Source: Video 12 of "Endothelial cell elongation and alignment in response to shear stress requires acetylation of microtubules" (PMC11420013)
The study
The authors culture human endothelial cells (aortic or umbilical vein) without flow or under laminar shear stress, perturb microtubule dynamics or acetylation with drugs or CRISPR, and examine cell shape and alignment.

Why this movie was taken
It belongs to a live-imaging set used to check microtubule growth under the different treatments. The cell is transfected with EB3-GFP (green), a marker of microtubule growth and polarity. There is one panel, with no treatment label or clock. The condition is unsure: the set includes DMSO control, taxol, nocodazole, colchicine, tubacin (HDAC6 inhibitor), 5z-7-oxozeaenol (TAK1 inhibitor), and loss of HDAC6 or aTAT1, each static or after 48 h of laminar shear stress. The file has no caption of its own. According to the methods, spinning disk confocal images were taken every 2 s for 2 min and denoised; the 61 frames fit this. Scale bar 20 µm.

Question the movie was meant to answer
In this cell, is there microtubule growth as reported by EB3-GFP, and if so where and how does the signal move over 2 min?

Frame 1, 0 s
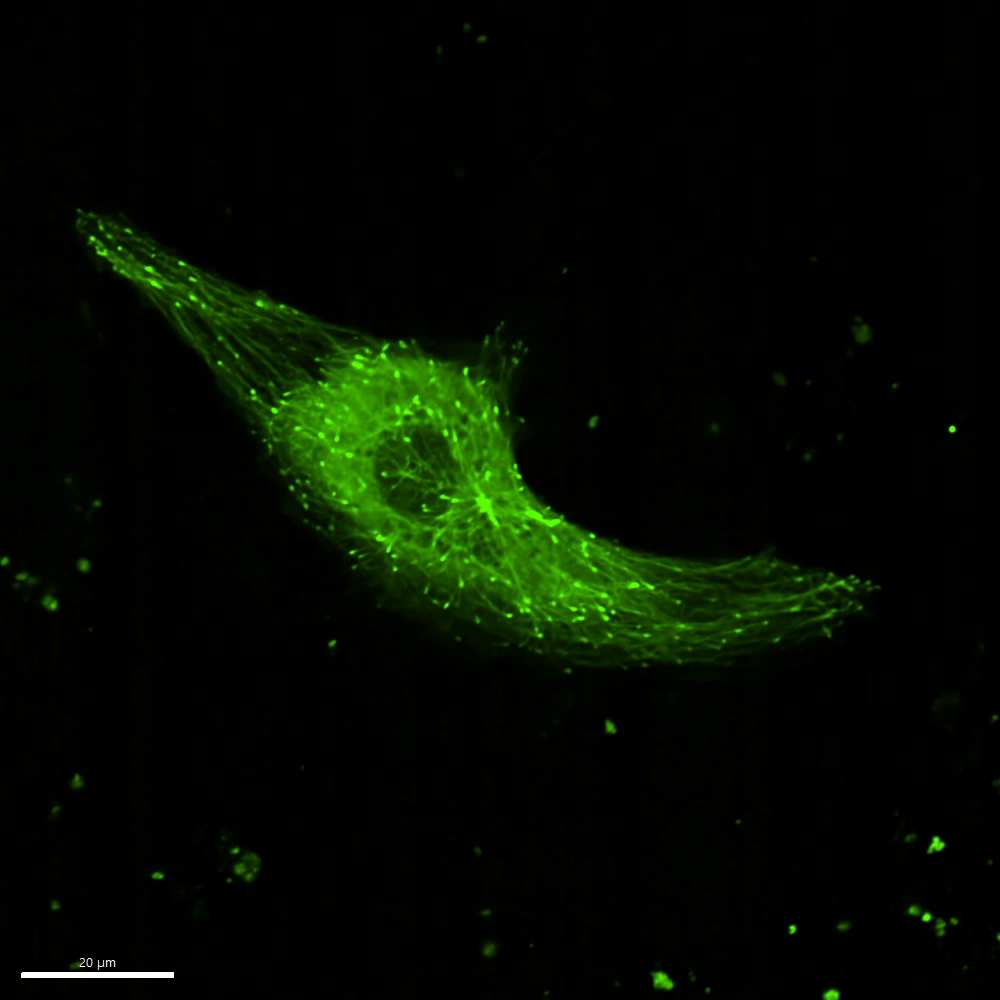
This endothelial cell keeps a polarised microtubule network. Minus ends are typically anchored at the centrosome or Golgi, and plus ends explore the periphery, switching between growth and shrinkage. EB3 recognises the GTP-like tubulin cap at growing plus ends and exchanges there within seconds, so EB3-GFP normally forms a comet that lasts only while the tip polymerises. The recording asks whether tips are growing in this cell, and where they go. In the set's labelled overview this same recording is the HDAC6-knockout cell without flow. HDAC6 is the main enzyme that removes the acetyl group from α-tubulin Lys40 (PMC5599508), so its microtubules are probably over-acetylated, which EB3 does not report.

The network looks intact and radial. Filaments converge on a bright focus beside the dark nucleus, probably the centrosome, and some cross over or under the nucleus. In the two tapered arms the microtubules run in parallel along the long axis, and EB3 spots reach both tips and a small side protrusion. The caps are short spots rather than long tails, which would fit slow growth, though only movement can prove growth. EB3-GFP also coats the lattice faintly, probably because it is expressed at a high level. The picture alone would not identify the treatment: in the same set a taxol-treated cell also has many EB3 spots and a nocodazole-treated cell keeps a dense radial array.

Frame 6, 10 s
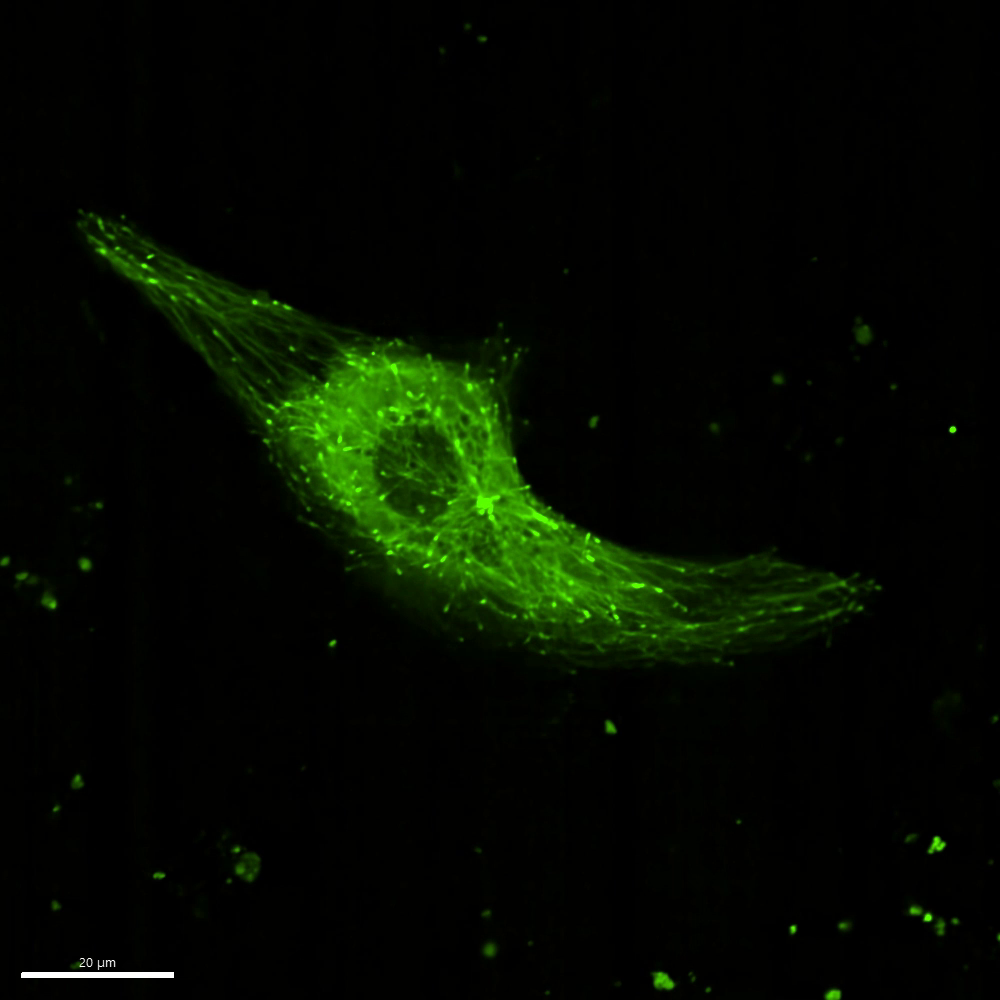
Microtubule plus ends are growing throughout this cell, slowly and mostly outward, so the tip-like spots noted earlier now qualify as EB3 comets. Within 10 s many caps advance along their filaments by about 0.8 µm, roughly their own length, around the nucleus, along the lower margin and in both arms, while the centrosomal focus, the cell outline and the debris outside stay put. Drift or cell movement therefore cannot explain it. Each cap moves on as tubulin adds at the tip, and EB3 leaves the older lattice behind it.

Many comets can be followed from frame to frame despite the crowding. The moving ones advance at a median of about 0.08 µm/s, and about four in five head away from the centrosome, as expected if the central organiser sets the polarity. That is slow: a static control cell of the same set, if filmed at the same 2 s interval, has comets running at about 0.3-0.4 µm/s, and other work cites about 0.3 µm/s in endothelium (PMC6698575). A substantial minority of ends barely move and may be pausing. Growth is thus active but slow; one cell cannot show that loss of HDAC6 is the cause.

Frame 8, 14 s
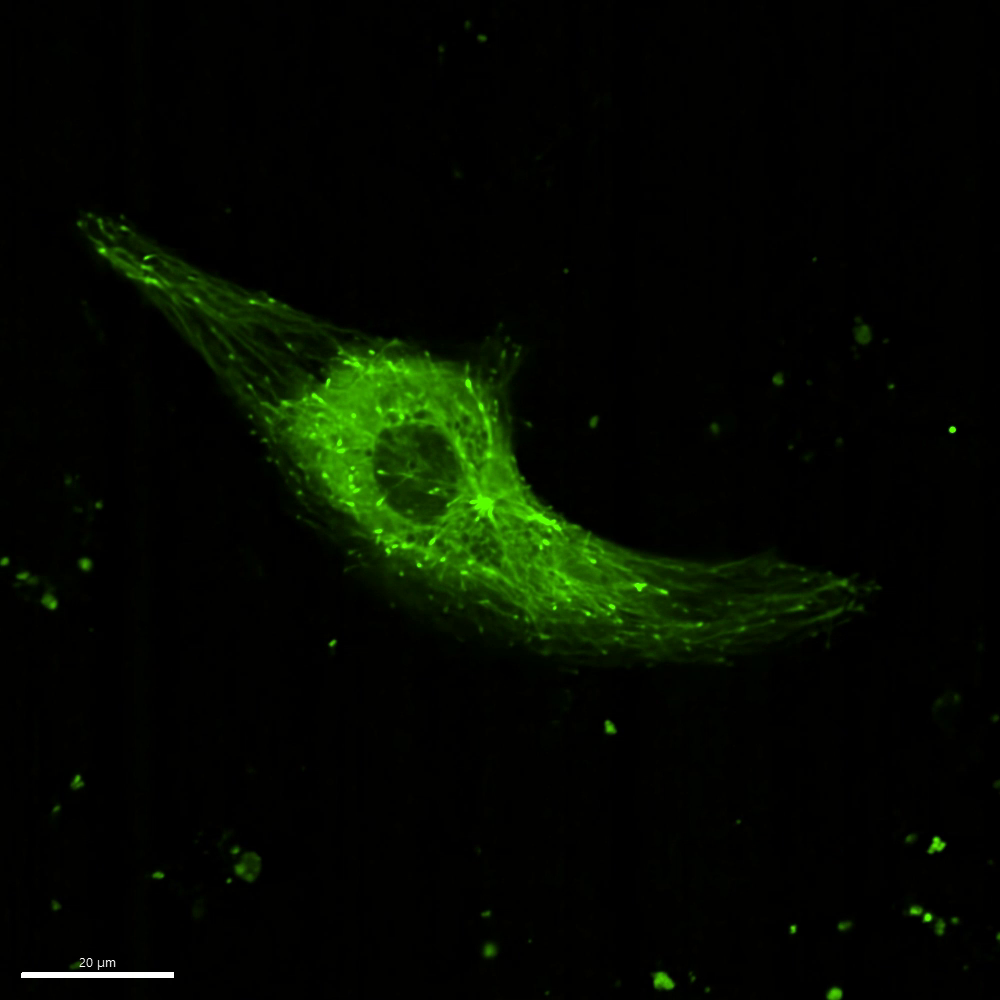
Plus-end growth continues at the same slow pace, so few ends visibly leave their places in 4 s. At about 0.08 µm/s a tip gains only about 0.3 µm, less than the length of its cap, and an end that seems to hold still need not be paused. Followed from 0 s, the thick bright patch in the long arm has crept toward the arm tip, and the end near the base of the side protrusion toward the cell edge, both at about 0.06 µm/s. These are therefore slowly growing ends or clusters of them. An end on the far side of the nucleus has moved only about half a micrometre in 14 s, and another at the upper nuclear border has not moved, so some tips do seem to pause.

The centrosomal focus stays fixed with spokes radiating from it, supporting its role as the organiser. Between the filaments, small dark gaps are probably vesicles or other organelles that exclude EB3-GFP. Spots along the lower margin and arms look fainter at 14 s, as fine detail softens across the cell, so this is a slight focus shift rather than halted growth.

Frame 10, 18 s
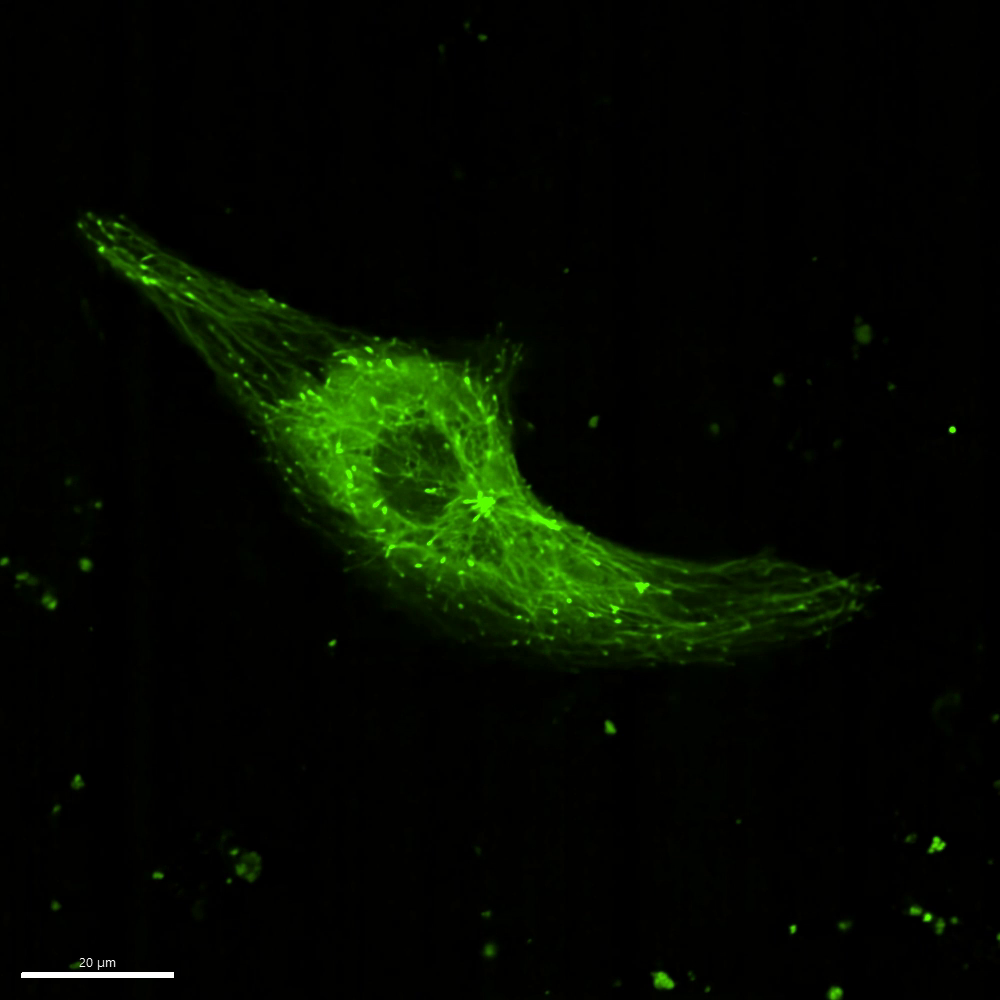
Tips keep growing, and the centrosome is sending some of them out. Between 14 and 18 s its compact EB3 focus opens into a small starburst of short, thick streaks, about 2 µm long, pointing outward in several directions. Filaments over the nucleus and in the cell body sharpen at the same time, so a slight focus shift makes the rays clearer, but some really move: one cap facing the concave edge has gone from about 2 to about 3 µm from the focus since 10 s, roughly 0.15 µm/s. That is what plus ends leaving γ-tubulin-seeded minus ends would look like, although regrowth of older microtubules would look the same.

Along the lower margin and the flank of the shorter arm, EB3 spots are again distinct. This supports the earlier view that their dimming was a focus effect, not halted growth.

The wedge-shaped patch in the long arm has advanced about 1 µm toward the arm tip since 0 s, too slowly to notice over 4 s. It is therefore more likely a group of slowly growing plus ends than an aggregate or static bundle. The end at the upper nuclear border still holds its place.

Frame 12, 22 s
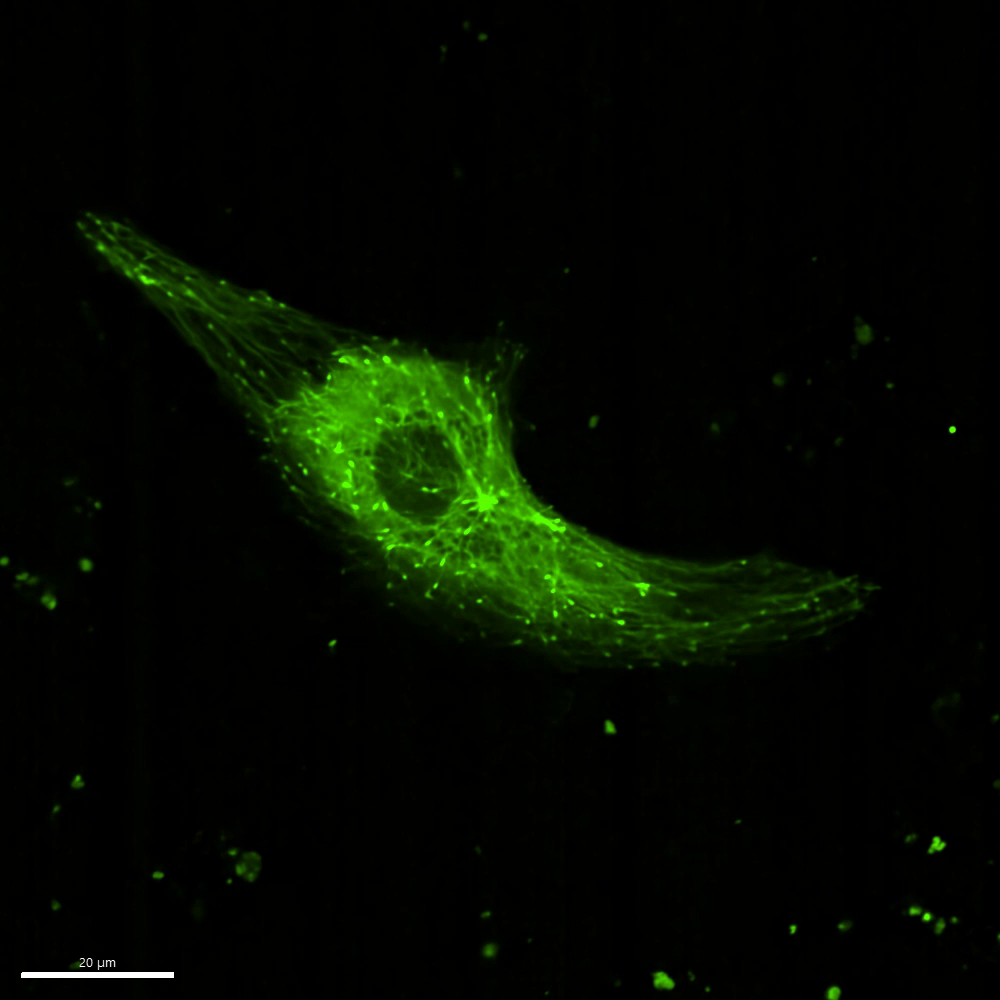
Plus ends keep growing outward through the cell body, most clearly in the sector between the nucleus and the lower margin. EB3 comets step forward there at both 20 and 22 s, and several are short streaks aligned with spokes from the centrosome, as expected of radial growth toward the edge.

The centrosomal starburst looks smaller at 22 s, but its rays have not simply vanished. At least two can be followed outward, one toward the nucleus and one toward the base of the long arm, at about 0.1 µm/s. Plus ends are therefore leaving the organiser. The side protrusion dims at the same time, so a small focus shift adds to the change in the rosette's outline.

The streak over the nucleus creeps away from the centrosome by a few tenths of a micrometre, as a slowly growing tip would. The wedge in the long arm also loosens its outline while edging toward the arm tip, which fits several tips at slightly different speeds better than a rigid aggregate.

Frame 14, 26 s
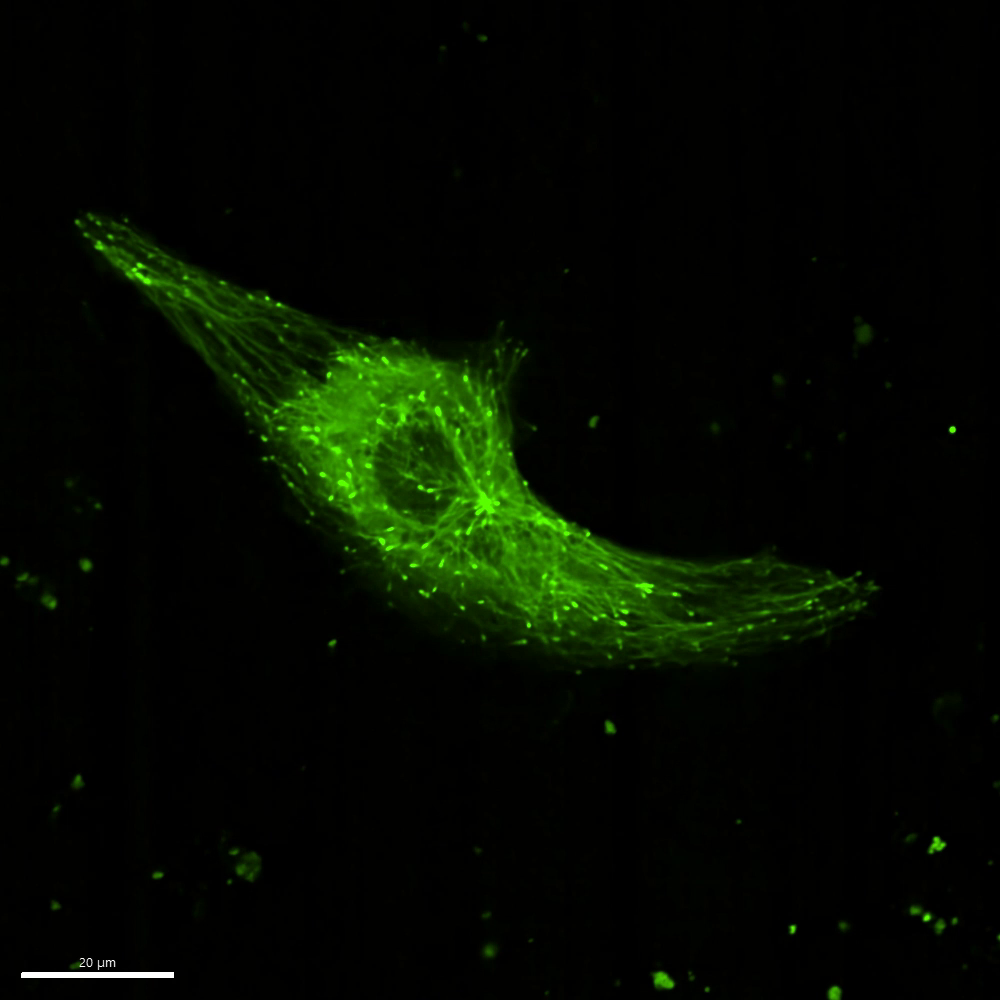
Clustered plus ends are separating as they grow. The bright strip beside the centrosome, along the concave edge, thins by 24 s and by 26 s has given way to fine filaments with separate EB3 spots further along toward the long arm. Several tips probably travelled together and then dispersed, although loss of focus could add to its fading. In the shorter arm, a bright patch likewise resolves into separate spots, with signal now nearer the tip, as expected if plus ends point outward there.

The centrosomal rays open again just as filaments over the nucleus and ends in the side protrusion sharpen, so focus helps to show them. The caps facing the nucleus and the long arm nevertheless continue the outward runs begun earlier, so the starburst is partly real outgrowth.

The streak over the nucleus moves on slowly, away from the centrosome. The long-arm wedge splays while its front keeps creeping toward the arm tip, which favours converging microtubules with several growing ends over one comet. At the upper nuclear border, the end that sat still for the first 20 s has begun to move outward.

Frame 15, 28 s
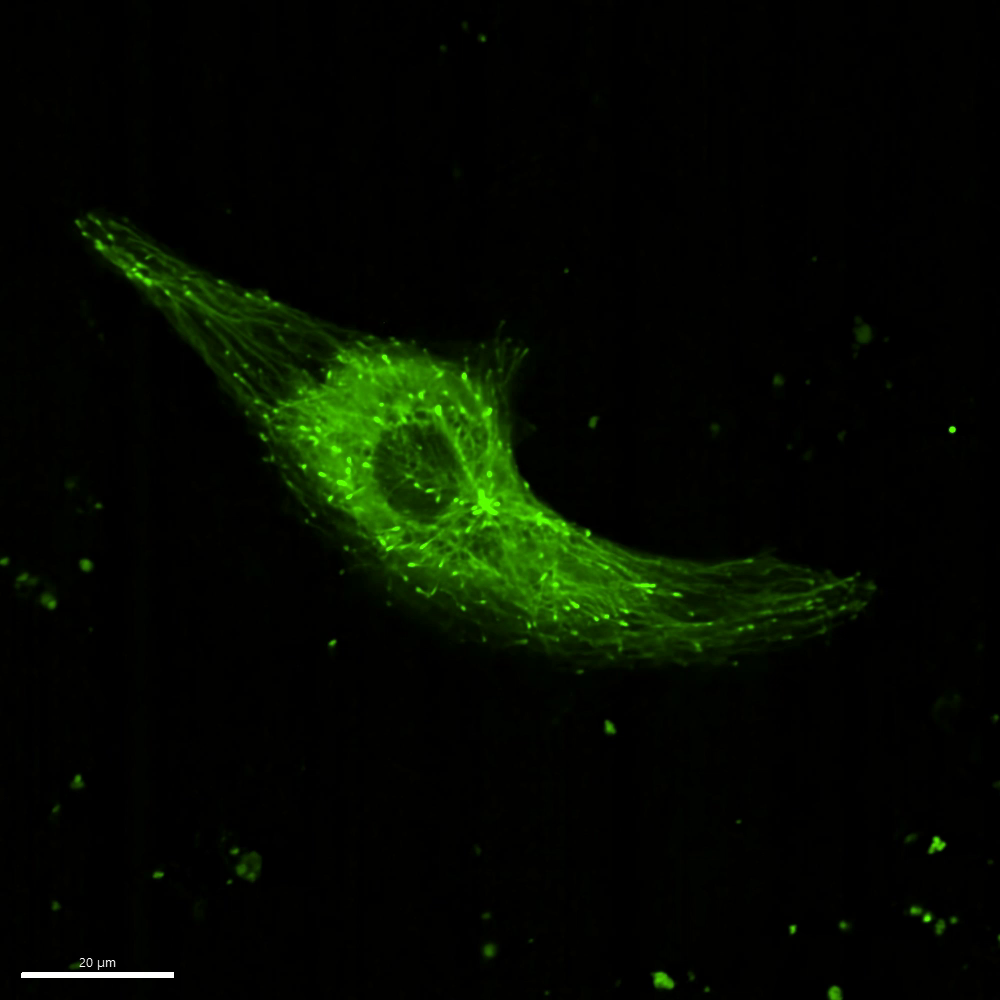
Plus ends keep growing outward, and comets can be matched from one frame to the next. Below the nucleus, several EB3 streaks hold their alignment with the centrosomal spokes and shift a few tenths of a micrometre at most away from the centrosome, in keeping with the slow pace of about 0.08 µm/s seen so far. Nearer the lower margin, a compact pair of ends opens into a V, probably two tips growing apart.

The long-arm wedge now resolves into parallel streaks pointing toward the arm tip. Its front has advanced nearly 2 µm since 0 s, so it is probably several aligned plus ends growing slowly together.

The centrosomal starburst stays open while ends in the side protrusion and filaments over the nucleus fade. Focus alone would be expected to dim them together, so this supports real outgrowth from the organiser. The bright end at the upper nuclear border, still until about 20 s, has now moved some 0.6 µm outward, so a pause has given way to growth.

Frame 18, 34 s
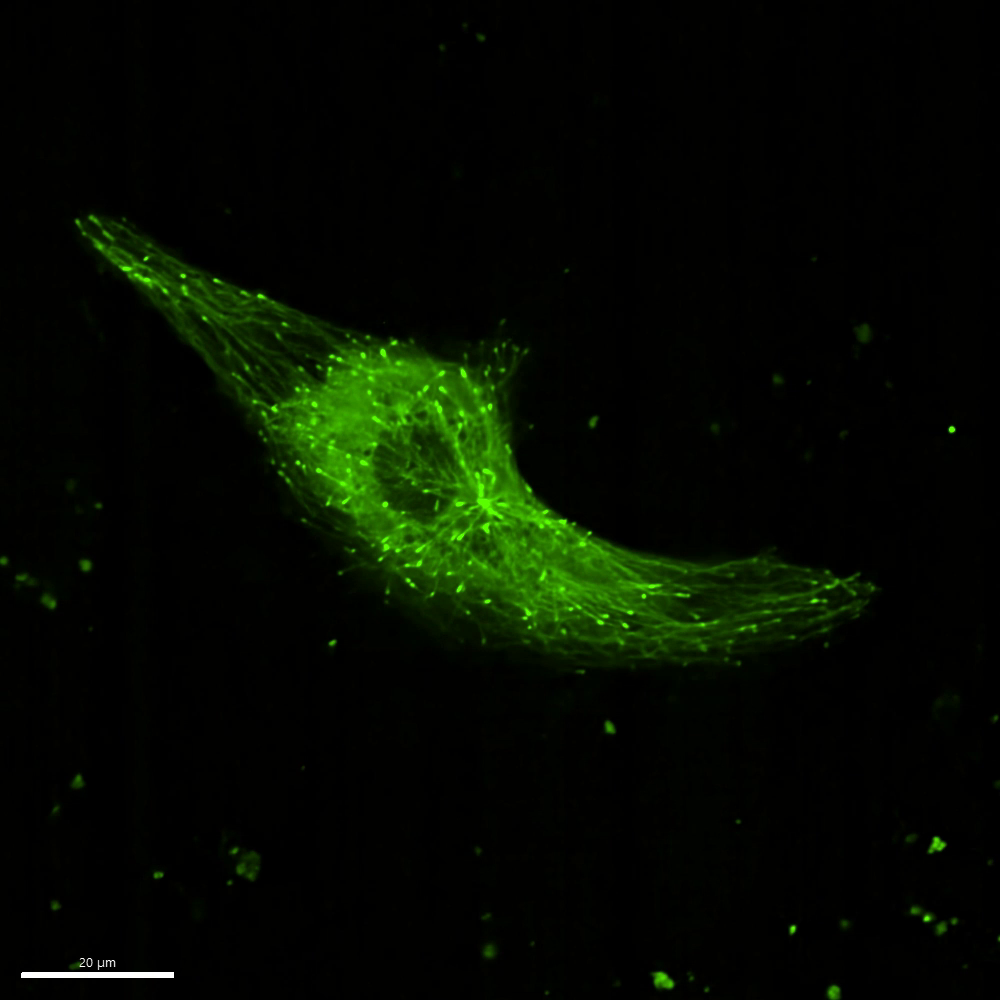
The centrosome is sending out several plus ends together. On the side facing the concave edge and the long arm, EB3 rays lengthen at each step, and one cap reaches nearly 3 µm from the focus by 34 s after starting from about 1 µm at 24 s, roughly 0.16 µm/s. On the opposite side, short streaks lie separated from the focus. The rays lengthen while ends in the side protrusion fade and then sharpen again, so a focus shift alone explains this poorly.

Toward the side protrusion, a hooked streak reaches about 4 µm out by 34 s. Its far end was already there as a separate spot at 26-28 s, so the whole hook did not grow from the focus in 6 s. It is more likely made of two crossing or curved tips. I still cannot tell newly seeded microtubules from regrowth of older ones.

The end at the upper nuclear border dims by 34 s as it moves outward, perhaps losing part of its cap or leaving the focal plane. The long-arm wedge thins into separate streaks and advances about half a micrometre toward the arm tip, again suggesting several aligned ends. Comets elsewhere keep stepping forward, so growth continues cell-wide.

